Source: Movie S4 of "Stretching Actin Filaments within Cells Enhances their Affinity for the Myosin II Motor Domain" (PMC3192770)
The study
The authors express GFP-tagged myosin II motor domains (S1) in Dictyostelium discoideum amoebae and ask whether they bind all actin filaments equally or favour some of them. The L596S mutation raises S1's affinity for actin in the presence of ATP; the probe lacks the tail needed to form myosin filaments.

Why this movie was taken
It tests the probe in cells without endogenous myosin II. Such cells cannot divide in suspension and become large and multinucleate. Placed on a substrate, they can divide by traction (cytokinesis C): parts crawl apart, joined by a thin cytoplasmic strand. The single grey channel is GFP-L596S S1 in live cells, by confocal microscopy; brighter means more probe, uncorrected for the amount of actin. Field width 135 µm; playback 420× real speed; no clock is printed and the frame interval is not given. The black band at the bottom is empty.

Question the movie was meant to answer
Without myosin II, where is the probe in cells undergoing cytokinesis C or retracting, and does its distribution change over time?

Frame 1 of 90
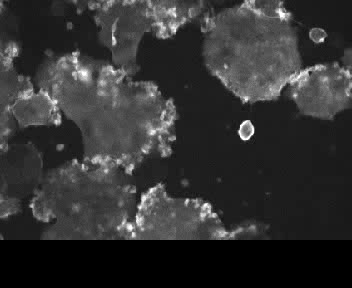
These Dictyostelium amoebae lack myosin II, so they cannot assemble the contractile filaments that normally tighten the cleavage furrow and pull in the rear. Nuclei accumulate without division, which explains cells about 35 µm or more across, against roughly 10 µm for an ordinary amoeba. Actin polymerisation still drives protrusion, and on a substrate opposing protrusions can tear such a cell apart. The GFP-L596S motor domain binds actin but cannot form myosin filaments, so its enrichment reports filaments it favours, or simply abundant ones, without recruitment by endogenous myosin II.

At the start, much of the probe is spread through the cytoplasm, and the rest is concentrated in the cortex, very unevenly. Ragged, knobbly margins carry bright clusters, while smooth, concave margins of the same cells are almost unlabelled. A single frame cannot say whether the ragged edges are retracting or advancing; retraction is my guess, since retreating membrane often crumples. Two small rounded bodies, one about 6–7 µm long, have probe around their whole cortex. A faint thread seems to run from one toward a large cell, so it may be a fragment left by traction-driven separation. No division is evident yet; edge movement will show which cortex the probe prefers.

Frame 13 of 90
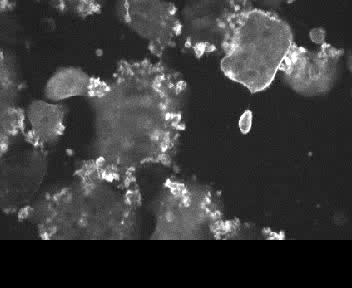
The large cell at upper right is retracting. Its cell body shrinks from about 37 to roughly 27 µm across, while its patchy cortex becomes a smooth, nearly continuous probe-rich line, so the probe can concentrate in retracting cortex without myosin II. Denser actin could contribute, since the probe is uncorrected for actin amount. A thin thread ties this cell's pointed tip to the small bright body, which lengthens toward it, probably under tension. The other small body loses its bright rim.

The large cell at left is being pulled into two parts. The neck to its upper lobe narrows progressively, and the lobe is now a smooth, compact body with a probe cluster on the side facing the main mass. This resembles traction-driven division, though a remaining bridge cannot be excluded.

My earlier guess about ragged edges looks wrong here: the main mass's knobbly far margin holds or advances slightly, so its clusters may be protrusive actin, while its smooth, nearly unlabelled inner edge recedes.

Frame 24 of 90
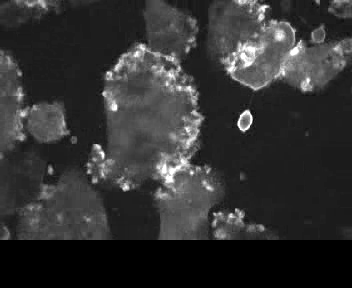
The left cell takes its upper lobe back, so my reading of traction-driven division there was wrong. The lobe thins to a tapered, broad-based tail, shrinks to a knob and merges into the main mass. As it withdraws, the cluster at its base fades and probe lines its outer cortex, then concentrates in the last bright knob. Retraction and this cortical enrichment therefore proceed without myosin II; passive cortical tension and pull from the advancing main mass probably drive them, though compacted actin could brighten the knob.

The main mass's ragged margin has advanced about 7 µm, supporting protrusive actin there. Its opposite smooth edge recedes but stays almost unlabelled, so retraction alone does not predict enrichment.

The upper-right cell keeps its probe-rich free cortex and its thread. The tethered body stays strongly rimmed but shortens slightly, so that link has not severed. A neighbour's ragged margin now overlaps this cell, making further shrinkage hard to judge.

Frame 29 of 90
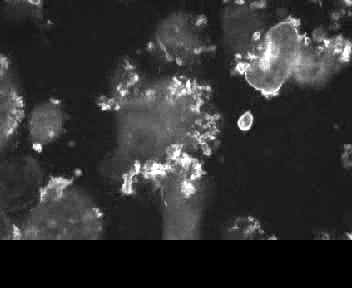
The main mass keeps crawling toward its ragged side, without myosin II: that margin advances about 6 µm while the smooth, almost unlabelled opposite edge follows by about 4 µm. Its probe-rich band breaks into separate clumps, some resolving into small hollow rings. These are probably actin-rich ruffles or macropinocytic cups, since Dictyostelium makes such structures, though a focal change could also break up the band. The same cell's upper margin withdraws and leaves bright clumps at its corner, so ragged cortex does not mark advance alone.

The upper-right cell keeps its thin probe-rich rim, but ragged clusters appear on it beside the tethered tip and persist. This cell has probably resumed local actin-driven protrusion on cortex that had been smooth. The tethered body stays in place with a strong rim and becomes somewhat shorter. Its thread becomes too faint to follow by the end, so it may have thinned or left focus; severing is not shown.

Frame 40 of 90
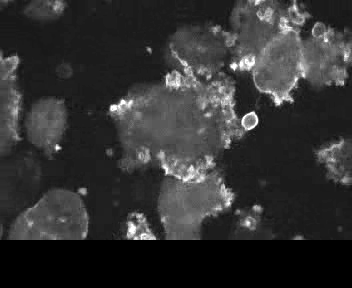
The main mass keeps spreading toward its ragged side. That margin advances roughly 6 µm and reaches the small tethered body, while the smooth opposite edge nearly stalls and the side lobes draw inward, leaving probe clusters at their tips. Against the cell below, a narrow gap opens and closes, with probe along the contact, so these are probably two neighbours rather than division products. The lower cell then extends its own ragged, probe-rich protrusion sideways.

At lower left, a cell loses its bright crest early, then withdraws about 6 µm and rounds up with only a thin, weak probe line. Protrusive actin was probably disassembled there before retraction, and enrichment in retracting cortex is modest in this case.

The thread to the upper-right cell is visible again, so it had not severed. The body it holds stays strongly rimmed and rounds up slightly. My note that this cell's ragged clusters persist was wrong: its free cortex smooths first, then fresh clusters form near the thread, suggesting repeated actin-driven protrusion.

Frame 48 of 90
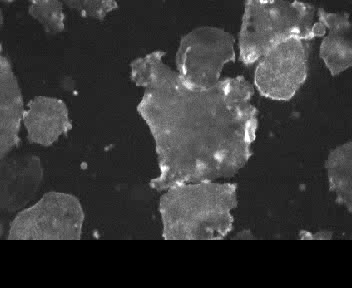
The main mass resumes hauling in its rear while protruding elsewhere. The bright cluster on its far corner fades first; the pale, nearly smooth edge then recedes about 10 µm, mostly late. Protrusive actin there probably disassembled before withdrawal. Meanwhile the ragged fringe separates into distinct clumps, one leading a new lobe about 10 µm beside the upper neighbour. The leading margin presses on the tethered body, which narrows against it. No division has occurred.

The upper-right cell withdraws its clusters near the thread and regains a smooth, probe-rich rim, again linking retraction with enrichment without myosin II. The cell below loses most of its lateral clusters.

In the last frame every cell changes at once, probably a shift of focus toward the substrate, so this is not actin remodelling; the clumps are likely ruffles standing above it. The receding edge was blurred just before and now shows a thin probe line, so my "almost unlabelled" description may hold only for the earlier plane. The tethered body stays in the same place and still stands out by its probe-rich rim, now about 10 µm long and flattened along the main mass's margin; its thread was still faintly visible just before the shift, so there is no sign that it snapped.

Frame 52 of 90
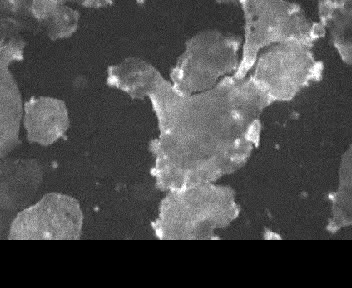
The main mass now pulls in opposing directions without myosin II. Its upper lobe crawls about 9 µm outward behind clustered probe, while the opposite shoulder spreads until it meets the upper-right cell. The flank below the first lobe is drawn inward by several µm and becomes a smooth, concave, probe-rich line. Tension between attached protrusions probably shapes it, and the probe may favour filaments under that load, though denser actin would look similar. This strengthens the link between retraction and enrichment in this plane. The neck stays broad, so this is not yet division.

The upper-right cell repolarises. A small protrusion appears on its side away from the main mass, then grows about 6 µm with bright clusters, while the probe rim elsewhere breaks up and fades. The rim's actin was probably disassembled as new protrusive actin assembled, although blur exaggerates the fading. Its neighbour above extends a tapered, probe-rich arm, and a dark cleft now separates the pale upper cell from the main mass.

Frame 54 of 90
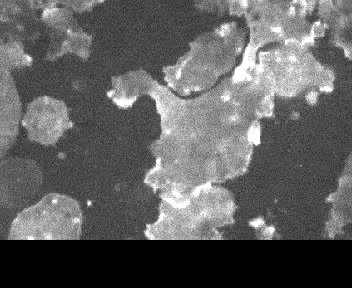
The main mass still protrudes on several fronts, and its arm to the upper lobe is being drawn thinner. The neck narrows from roughly 8 to 6 µm while its smooth, concave flank keeps a probe-rich line. The lobe stops advancing: its outer clusters weaken first, then a bright crest forms on its lower side, so its protrusive actin has probably reoriented. Less outward pull could let the lobe be reabsorbed, as the earlier one was; division is not shown.

The upper-right cell extends its protrusion another 4–5 µm. Probe leads, then shifts to the lower side as paler cytoplasm fills in behind, fitting rapid actin turnover. Beside it, the main mass pushes out a small probe-edged lobe.

The neighbour's tapered arm stops lengthening: its tip stays nearly fixed but gains probe, so it is probably now anchored and under tension. Compacted actin could also contribute, and the last frame is brighter overall. The pale neighbour elongates, with a continuous cleft separating it from the main mass.

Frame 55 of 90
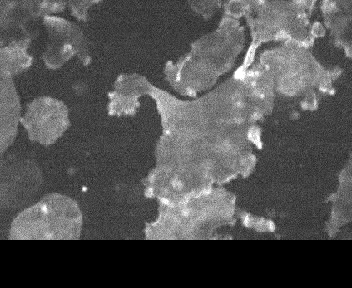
The main mass's upper lobe resumes protruding without myosin II, along the path its probe crest marked. Its lower side advances about 3 µm as a square, ragged front, where paler cytoplasm has replaced the crest and probe remains at the outer edges. Protrusive actin probably assembled there first and then turned over. The neck thins from about 6 to 4 µm and stays smooth, so the lobe still pulls against the main mass; my suggestion that it might be reabsorbed looks less likely, though the two remain joined.

Elsewhere the main mass withdraws small bumps along its inner flank and pushes a rounded lobe from its far corner. The upper-right cell's outer protrusions branch and lengthen by 2–3 µm.

The tapered arm narrows to roughly half its width as the clefts beside it open, while its probe-rich tip stays fixed. This supports an anchored tail that is thinning under tension. The whole frame is dimmer, so general fading is not probe release.

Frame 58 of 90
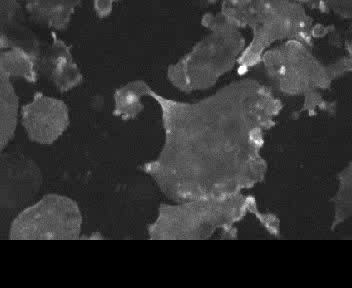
The main mass is now pulling its upper lobe out on a thin strand without myosin II. The neck narrows from about 4 to just over 2 µm, while probe remains along its smooth edges and in the triangular base where it joins the cell body. Traction from the cell body's opposite side probably stretches it: the outer shoulder and a lower lobe there advance roughly 3–4 µm behind ragged, probe-rich edges. Between them sits the small body once tethered to the upper-right cell; it has lost its hollow, rimmed look and shortens to a compact, intensely probe-bright block about 7 µm long, pinned against the margin. The inner flank recedes by a similar amount and becomes smoothly concave between the neck and a probe-tipped corner that probably still adheres. The upper lobe loses its square front and rounds up, so its renewed protrusion was brief; division by traction or reabsorption are both still possible.

The upper neighbour's tapered arm parts from the main mass, then broadens behind a compact probe-rich knob. That reverses the thinning I described and suggests tension eased as contact was lost. Overall dimming does not indicate probe release.

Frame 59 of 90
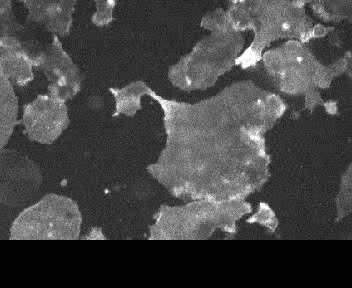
The upper neighbour is retracting its tapered arm without myosin II. The tip withdraws about 4 µm, and its compact knob becomes a broad, intensely probe-rich mass. The rise exceeds the general brightening, so it strengthens the link between retraction and enrichment, although actin crowded into a shortening tail could contribute.

The main mass still holds its upper lobe by a strand about 2.5 µm wide, with probe along the strand and in its triangular base. The lobe loses its central cluster and draws into probe-tipped corners with concave sides between them, as if stretched between adhesions. On the opposite side, a shoulder advances roughly 2 µm, so traction probably continues. In the notch below it, the small body once tethered to the upper-right cell loses its compact outline and spreads into an irregular probe-rich patch continuous with the main mass's edge. It may be flattening under that cell, being engulfed or fusing; the frames cannot separate these. Division is not shown.

The lower cell's side arm and the upper-right cell's protrusion now each leave a separate probe-rich piece. These may be torn-off fragments, but every cell changes at once, so a focus shift could hide thin connections.

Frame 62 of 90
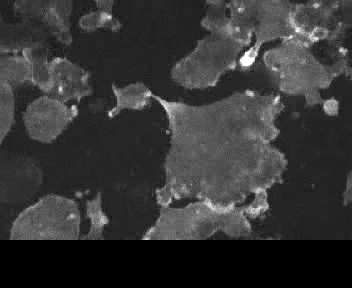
The main mass is stretching its link to the upper lobe into a thinner strand without myosin II, which narrows from about 2.5 to 1.5 µm. Probe stays along the strand and curves down the smooth, concave flank at its base, and a bright spot appears where the strand meets the lobe. On the opposite side, the lower shoulder advances roughly 7 µm behind ragged clusters, so traction probably supplies the pull. Beside it, the patch left by the once-tethered body curls into a small hook at the notch, then fades into the main mass as the margin pushes past it. The main mass has probably engulfed it or fused with it, though it could also have left the focal plane. The lobe remains attached.

The inner corner I thought still adhered has released: it withdraws about 7 µm, leaving a weakly labelled edge, while a new ragged protrusion forms below it. Retraction alone therefore still does not predict enrichment; strand tension or denser actin may distinguish the flank.

The upper neighbour's arm barely shortens further. Its stem thins and its intensely bright mass compacts into a smaller knob, probably anchored and under tension.

The piece beside the upper-right cell stays separate and rounds up, supporting a fragment; the lower piece moves to the cells' margins, so its separation is uncertain.

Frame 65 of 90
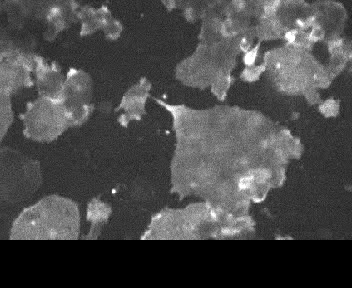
The main mass is drawing its link to the upper lobe into a fine strand without myosin II. The strand straightens and lengthens by about 2 µm, thinning most beside the lobe, while probe stays in its root and triangular base. The opposite margin advances about 6 µm, so traction probably supplies tension. The lobe's far corners pull in and its ragged, probe-tipped ends spread crosswise. This now looks more like cytokinesis C, but a connection remains.

The main mass also withdraws its upper shoulder and recent lower inner protrusion by roughly 6 µm each. Both lose clusters and end weakly labelled, so retraction alone still does not predict enrichment. Near the lower cell, a hollow probe-rich piece becomes a patch overlapping the main mass, probably a folded ruffle or overlapping arm.

The upper neighbour's knob loses intensity as a paler lobe appears beyond it, suggesting renewed protrusion, while the pale neighbour extends a lobe about 5 µm. The suspected fragment turns angular and nearly meets its cell, making its separation less certain.

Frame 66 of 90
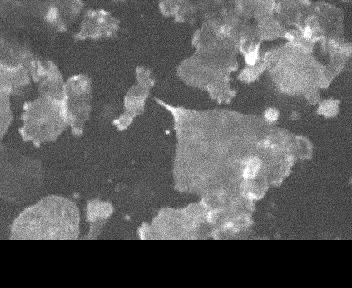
The upper lobe is pulling away from the main mass, probably nearing or completing cytokinesis C without myosin II. The strand now tapers to a probe-rich point, with a dark gap of roughly 2 µm before the lobe it previously reached. A thread too thin or out of focus to detect could remain, and the strand has barely recoiled, so separation is likely but not proven. The lobe lengthens from about 20 to 26 µm and narrows as its ends extend in opposite directions. Its actin-driven protrusion is therefore directed mostly across the strand, not straight away from the main mass.

The main mass continues to counter-pull: a lobe on its far margin advances about 4 µm, with a thin probe rim around paler cytoplasm. Probe still fills the strand and its triangular base, while the smooth inner edge is only weakly labelled. That contrast persists even if the bridge has broken, so denser actin or slow filament turnover may sustain it as well as tension. The brighter background makes overall intensity a poor guide to probe binding.

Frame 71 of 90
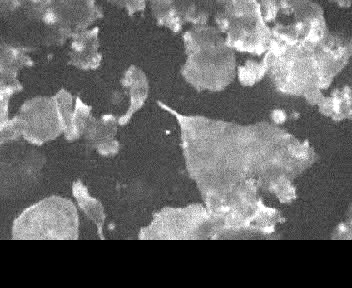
The upper lobe and main mass have now moved apart without myosin II: the gap beyond the strand's tip widens from about 2 to 4 µm. On its way the lobe pushes its lower end into contact with a protrusion from the left-hand cells, then parts from it and curves into a crescent whose former contact end is a narrow, probe-rich tail. It has therefore changed direction after meeting a neighbour, and grip on that neighbour may have helped pull it clear. This strengthens the case for completed cytokinesis C. The strand stays straight and strongly labelled but does not recoil, so it is probably anchored to the substrate, and load from the former partner is not needed to keep probe there.

The main mass draws in its lower inner flank by about 8 µm, ending with a thin, knobbly probe line. That edge was weakly labelled earlier, so enrichment can develop during retraction, though brightness rises elsewhere too. Its far margin pushes out a point about 5 µm long, then partly withdraws it.

Among the left-hand cells, an arm parts from a small wedge-shaped body and retracts roughly 8 µm with probe-rich tips. Whether this broke a division bridge or only a contact between neighbours is unclear.

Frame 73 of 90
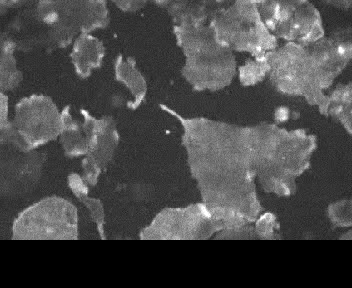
The former upper lobe is crawling away as an independent cell without myosin II. It extends its upper end about 5 µm and draws in its tail by about 6 µm, keeping probe at the shrinking tail tip. The gap from the strand grows again, strengthening the case for completed cytokinesis C. The strand's tip shifts only about 1 µm while its root moves slightly more with the main mass, so it is probably still anchored and stretched. Probe stays concentrated in it as the triangular base fades more than the general dimming suggests, so compacted or slow-turnover actin may persist there.

The main mass spreads its upper shoulder behind a probe-rich margin, and the lower ragged cluster becomes a rounded, probe-rimmed piece, though a focus change may hide a connection.

Among the left-hand cells, two arms narrow into probe-rich spikes, one shortening by roughly 7 µm, while one neighbour spreads about 10 µm the opposite way. These look like tails retracting behind migrating cells, favouring a broken contact over a division bridge.

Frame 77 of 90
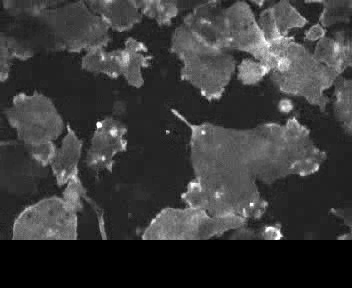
The main mass tows its division strand along as it crawls away without myosin II. Tip and root both move about 4.5 µm while the strand stays straight and about 10 µm long, so my note that its tip was still anchored and being stretched no longer fits; the adhesion has probably slipped or released. Probe persists in the strand, so firm anchorage does not seem necessary; compacted or slowly turning-over actin is more likely, though drag could maintain some tension. The cell's far margin advances about 4 µm, and a probe-rimmed, hollow protrusion grows from its lower inner flank, probably a ruffle or macropinocytic cup.

The separated daughter withdraws its tail by about 7 µm, losing the bright tip, and presses its probe-rich front against a neighbour; fusion is not shown.

The left-hand pair crawls apart with no visible bridge. One tail compacts into an intensely probe-rich knob, while the other thins to a weaker spike, so similar retractions enrich the probe unequally.

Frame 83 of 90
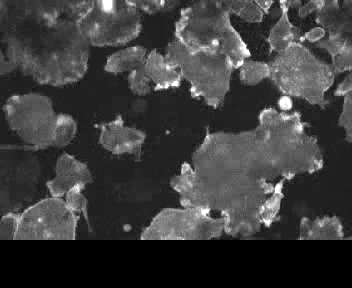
The main mass is resorbing its division strand without myosin II. The strand bends slightly, swings upright and shortens from about 10 to 7 µm while its tip loses probe; it then quickly becomes a faint stub of about 3 µm. Bending suggests it had gone slack, so elastic recoil, membrane tension and actin disassembly probably suffice for its withdrawal, though the tip may partly have left focus. The enrichment is therefore long-lived but not permanent, and my suggestion that drag kept the strand under tension looks weaker.

The cell meanwhile redirects its protrusion: its upper shoulder extends about 6 µm as rounded, probe-rimmed lobes that rise toward, and by the end touch, a bright round body about 5 µm across resting above it. A ragged cluster pushes out from the lower inner flank. These are probably ruffles or macropinocytic cups, and the pair of lobes beside the round body may be starting to take it up. A small probe-rich cell moves up against the opposite flank; fusion is not shown.

Among the left-hand cells, the long tail shortens and thins with weak labelling throughout, again showing that retraction does not always enrich the probe.

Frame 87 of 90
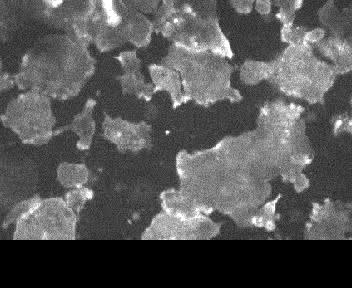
The main mass finishes resorbing its division strand without myosin II. The stub persists briefly, then merges into the margin as that corner recedes roughly 6 µm and becomes a smooth, probe-lined edge. This supports retraction-linked enrichment, although the last frame is brighter overall. On its upper shoulder, the two probe-rimmed lobes come up on either side of the small round body, which dims and then disappears as they join. The cell has probably engulfed or overgrown it, though no separate vacuole is visible and it may have drifted out of focus. Just below the former stub, the ragged clusters give way to a broader sheet with a probe-rich corner, probably as protrusive actin turns over and cytoplasm fills in. The probe-rich cell on the opposite flank stays distinct, so fusion looks less likely.

The topmost neighbour draws in its tapered corner about 6 µm while its smooth free edge stays strongly labelled. The paler cell below it broadens its pointed end into a ragged front.

At left, a small cell crawls about 8 µm away from a rounded neighbour, then spreads its probe-rich ends crosswise, leaving a link about 2 µm thick. The small cell already had its own outline when it lay under that neighbour, and its link first runs on along the neighbour's lower edge, so this is more likely its own trailing tail than a bridge of cytokinesis C. The link is only weakly labelled, so a thin process alone does not ensure enrichment.

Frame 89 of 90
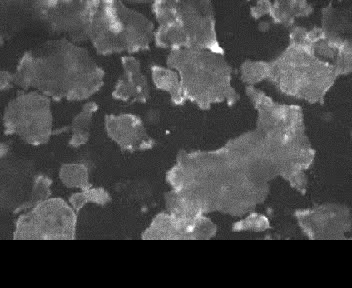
The topmost neighbour keeps pulling in its tapered corner without myosin II. The tip withdraws about 4 µm, and probe spread along the adjoining free edge gathers into a compact, intensely bright knob, while most of the field dims slightly. This strengthens the link between retraction and enrichment, though compacted actin could contribute.

The main mass withdraws its lower margin by roughly 4–5 µm, leaving it weakly labelled, so retraction still does not always enrich the probe. That opens a gap to the small probe-rich cell, which draws in its spike and becomes smoother and elongated; the two were touching, not fusing. Elsewhere the main mass redirects protrusion: its upper shoulder pushes out a new arm of about 6 µm, and its inner flank advances behind clusters as the bright corner above fades, probably through local actin turnover.

At left, the weakly labelled link still runs from the small cell to its rounded neighbour, with little lengthening, as expected for a tail still stuck at its end rather than a bridge being pulled apart.

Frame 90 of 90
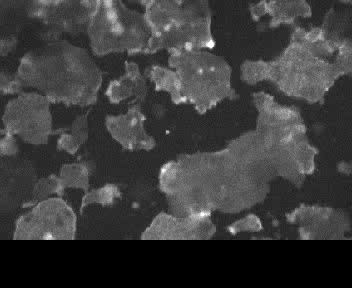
The topmost neighbour is still hauling in its tail without myosin II: its intensely probe-rich knob withdraws about 3 µm with the adjoining edge and becomes smaller, so compacted actin may add to the enrichment.

The main mass partly retracts its new upper arm, while the bright clusters on its inner flank become a rounded, probe-rimmed lobe that advances about 4 µm. Its opposite ragged cluster also becomes a rimmed lobe as the tip below fades, probably through rapid actin turnover.

At left, the small cell pulls its upper end into a faint spike and shifts its bulk and probe downward, toward the rounded neighbour. The weakly labelled link shortens, as a tail being taken in would. Below, another small cell crawls about 4 µm, probe-bright in front, trailing a weak tail.

Across the movie, probe often accumulates in retracting cortex and persisted in the division strand, but also marks protrusions. Myosin II is therefore unnecessary for this changing pattern; actin density remains uncontrolled.

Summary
Without myosin II, these oversized amoebae still crawl, retract and divide by actin-driven protrusion, adhesion and probably passive cortical tension. Times are frame numbers because the interval is unknown. In frames 1–13, the upper-right cell shrinks and its patchy cortex becomes a continuous probe-rich rim. By frame 24 the large left cell has reabsorbed one lobe, so stretching does not guarantee division. Between about frames 41 and 52 it sends out a second lobe while spreading oppositely. The neck thins from about 8 µm at frame 52 to 4 µm at 55 and 1.5 µm by 62, with probe along it and its concave base. A gap appears by frame 66 and widens, and the daughter, after briefly touching a neighbour, crawls away by frame 73, so cytokinesis C is probably complete. The larger cell tows the probe-rich strand, then resorbs it by frame 87. The same cell runs into a small probe-rimmed body tethered to the upper-right cell, squeezes it against its margin (40–58) and probably engulfs or fuses with it (59–62). Meanwhile, neighbours form bright retracting tails (frames 59 and 89–90), while clusters and rims on protrusions appear and fade. A focus shift near frame 48 limits comparison across it.

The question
The probe concentrates in the division strand and its base (frames 58–77), in smooth retracting cortex (13, 52) and in withdrawing tail knobs (59, 89–90). Its distribution changes: rims form and break up, and the strand's enrichment outlasts separation, then disappears (83–87). Myosin II is therefore not needed for these patterns. In the paper's companion movies of starved wild-type cells, wild-type S1 fills the cytoplasm with almost no bright cortex, while L596S S1 gives bright cortical patches about twice the interior level, much as here. The cortical signal is therefore unlikely to be only cell thickness.

The movie answers where the probe goes and whether it changes clearly, but why only partly. Protrusions are also labelled, some retracting edges stay weak (62, 65, 83, 89), and the final severing was not resolved. Without an actin reference, a preference for tensed or otherwise distinct filaments cannot be separated from denser actin.

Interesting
1. The strand kept its probe after separation, while towed (frames 66–80, about 2–3 times the cytoplasm), then lost it during resorption. In the paper's companion movie of GFP-myosin II on the strand of a dividing cell, the broken ends instead collapse within a frame into a bright tip; the unknown frame intervals prevent a direct comparison of rates. Compacted or slowly turning-over actin may hold the probe without pull from a partner. The persistence is fairly certain, the cause uncertain. Ratio imaging against RFP-actin, FRAP and laser cutting of intact strands could test this.

2. Similar retracting tails were labelled unequally: one formed an intense knob, another stayed weak (77–83). Adhesion, load or actin density may differ. The contrast is clear, though expression and focus may contribute. Probe-to-actin ratios with an adhesion marker, on substrates of different stickiness, would help.

3. The strand thinned most beside the smaller lobe and apparently broke there, leaving most of it with the larger cell (62–73). Weaker cortex at that end, or the lobe's crosswise pull, could decide the break site. This is one event with an unseen break, so confidence is low. Many divisions should be scored with membrane and actin labels in z-stacks, plus traction-force microscopy.

